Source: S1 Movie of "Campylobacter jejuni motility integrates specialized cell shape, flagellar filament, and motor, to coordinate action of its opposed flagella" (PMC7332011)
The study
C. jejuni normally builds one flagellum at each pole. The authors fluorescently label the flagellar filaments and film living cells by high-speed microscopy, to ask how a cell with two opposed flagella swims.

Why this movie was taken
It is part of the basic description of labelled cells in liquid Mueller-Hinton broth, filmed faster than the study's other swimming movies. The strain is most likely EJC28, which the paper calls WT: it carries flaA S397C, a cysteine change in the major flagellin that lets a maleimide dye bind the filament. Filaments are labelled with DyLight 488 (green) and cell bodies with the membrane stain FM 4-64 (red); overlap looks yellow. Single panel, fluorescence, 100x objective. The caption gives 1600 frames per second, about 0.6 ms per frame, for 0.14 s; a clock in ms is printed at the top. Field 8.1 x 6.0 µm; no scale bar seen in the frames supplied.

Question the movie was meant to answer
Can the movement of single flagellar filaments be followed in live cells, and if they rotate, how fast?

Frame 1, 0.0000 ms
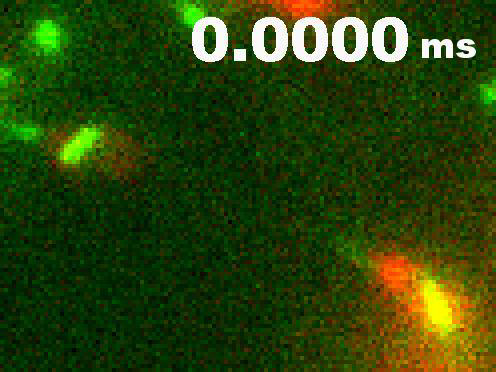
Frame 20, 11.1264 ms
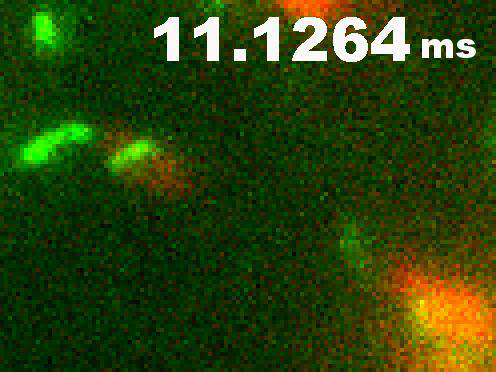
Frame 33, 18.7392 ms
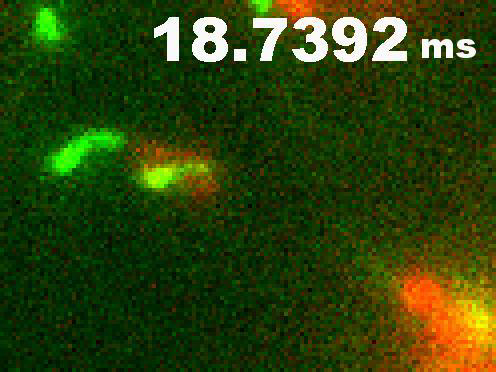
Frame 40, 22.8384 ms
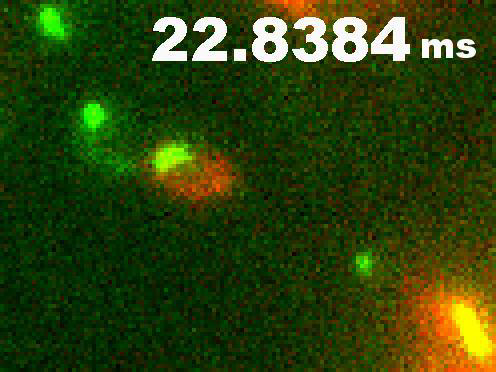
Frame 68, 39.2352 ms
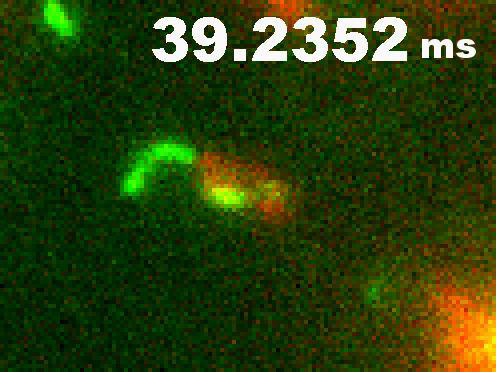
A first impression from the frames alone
The wrapped filament turns more slowly than the trailing one and slips by more than a whole turn, so the two motors are not phase-locked. Seen in frames: both filaments cycle through recognisable stages, and bends run rearward along both. Between about 10 and 99 ms the trailing filament completes ten turns (about 110 Hz) and the wrapped strand fewer than nine (about 95 Hz). Body counter-rotation is shared if both turn in the same sense, so it cannot produce a slip larger than a turn. Inference: opposed motors can cooperate without synchrony, and extra drag beside the body probably loads the wrapped motor. Alternatives are two motors with different torque or stator number.

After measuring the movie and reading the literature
Campylobacter's two flagella need not turn in step
In one swimming Campylobacter cell the flagellum wrapped round the body turned about 94 times a second and the trailing one about 112, drifting more than a turn apart; a second cell drifted the opposite way and a third kept nearly in step, so being wrapped does not by itself make a flagellum slow.

The tests that would explain this finding cannot be run on these movies, and two cells speak against the explanation offered. The count itself holds.

Campylobacter jejuni can swim with one flagellum trailing and the other, from the front pole, wrapped back along the body. In the one measurable cell of S1, both filaments carry clear rearward waves in the frame of the moving body. The trailing filament turns at about 112 Hz and the wrapped one at about 94 Hz. From 10 to 99 ms they make 9.9 and 8.3 turns, and the slip of about 1.6 turns is alike in all twelve pairs of axial positions. The gap is present in each third of the run, but shrinks in the last. Wobble or a dim far strand would not remove whole turns so consistently.

The proposed cause, drag beside the body, does not hold as a rule. After the reversal in S5 the wrapped filament is the faster, by about 0.75 turn over 28 frames, in every window tested, although most strongly as the cell leaves view. In S7 the filaments make 10.8 and 10.5 turns and slow together. So 2 of 3 cells slip, in opposite directions, and 1 of 3 nearly locks. The short stretch before the S5 reversal fits drag, but also fits a filament that is faster in either role; three turns cannot decide. Unequal motors or filaments are my preferred, untested cause.

A separate body wave near 151 Hz is most simply the roll of the helical body. If it adds to both filaments, motor speeds differ by only 6-7%. That is inference.

The paper uses S1 for 'approximately 100 Hz' and states that both filaments of a cell turn at approximately the same rate in a coherent wave. Figs 1-3 show no rate or phase, and the reviewer files are silent. S7 supports the statement; S1 is an exception. The S1 cell is also faster than the Fig 1D cells in plain broth, so it may not be typical. A Helicobacter suis model already gives unequal wrapped and extended rates. What is left is a measured exception in one cell, with a second slipping the other way. Many cells filmed above 1000 frames/s through reversals would show whether rate follows role or filament.

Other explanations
1. Extra drag on the wrapped filament. For: S1 sign; S5 before reversal (wrapped 93-99 Hz, trailing 103-118 Hz); a Helicobacter suis model finds omega2 much below omega1 for wrapped against extended bundles. Against: S5 after reversal has the opposite sign; S7 shows no lag of the wrapped filament. About 25% as main cause in S1.
2. The rate stays with one filament or pole. For: in S5 the filament that trailed faster before the swap is the faster one when wrapped after it. Against: about three turns before the swap, near a reversal, in 1 of 1 cell; the S1 gap also drifts within one run. Suggestive only.
3. Weak coupling that locks in some cells. For: S7; uneven slip in S1. Chance near-equality in S7 is not excluded. About 25%.
4. Miscount from wobble or a faint far strand. Against: all bands and two methods agree. Under 3%.
5. Shared body counter-rotation. It cancels if both filaments turn in the same sense, and both waves run rearward. Under 5%.

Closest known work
PMC7332011 (opened; source): same cells, says rates are approximately the same. Left as new: the measured 17-18 Hz gap and whole-turn slip in 1 cell, and opposite slip in a second.
PMC6158295 (opened in passages, nearest other paper; Helicobacter suis): equal-torque model in which wrapped and extended bundles rotate at different rates, the wrapped one much slower. Same: rates at the two ends need not match. Differs: model of bundles; no per-filament phase found in the passages read.
PMC6356978 (abstract only): two-flagellum swimmer simulation, steadily rotating flagella.
PMC9021275, PMC9765564, PMC5711944 (search result only): wrapping by polar bundles.
Independent motors within one E. coli cell is established knowledge, not checked here.

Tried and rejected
Rejected: repeated frames and saturation; miscount; a general rule that wrapped is slower; permanent lock in the S1 cell.
Against my own reading: S7 is near-locked; S5 slip is under one turn and largest as the cell exits; S5 before reversal fits drag; S1's gap narrows with time; the 151 Hz wave fits poorly at one position in the first half (160 Hz, R2 0.27). S7 runs at 200 frames/s, so absolute rates may be aliased.
Second cells in S1 and S7 were laid out but the wrapped strand was too faint or the run too short to count. S2 could not be opened (limit); S9 and S10 not opened.

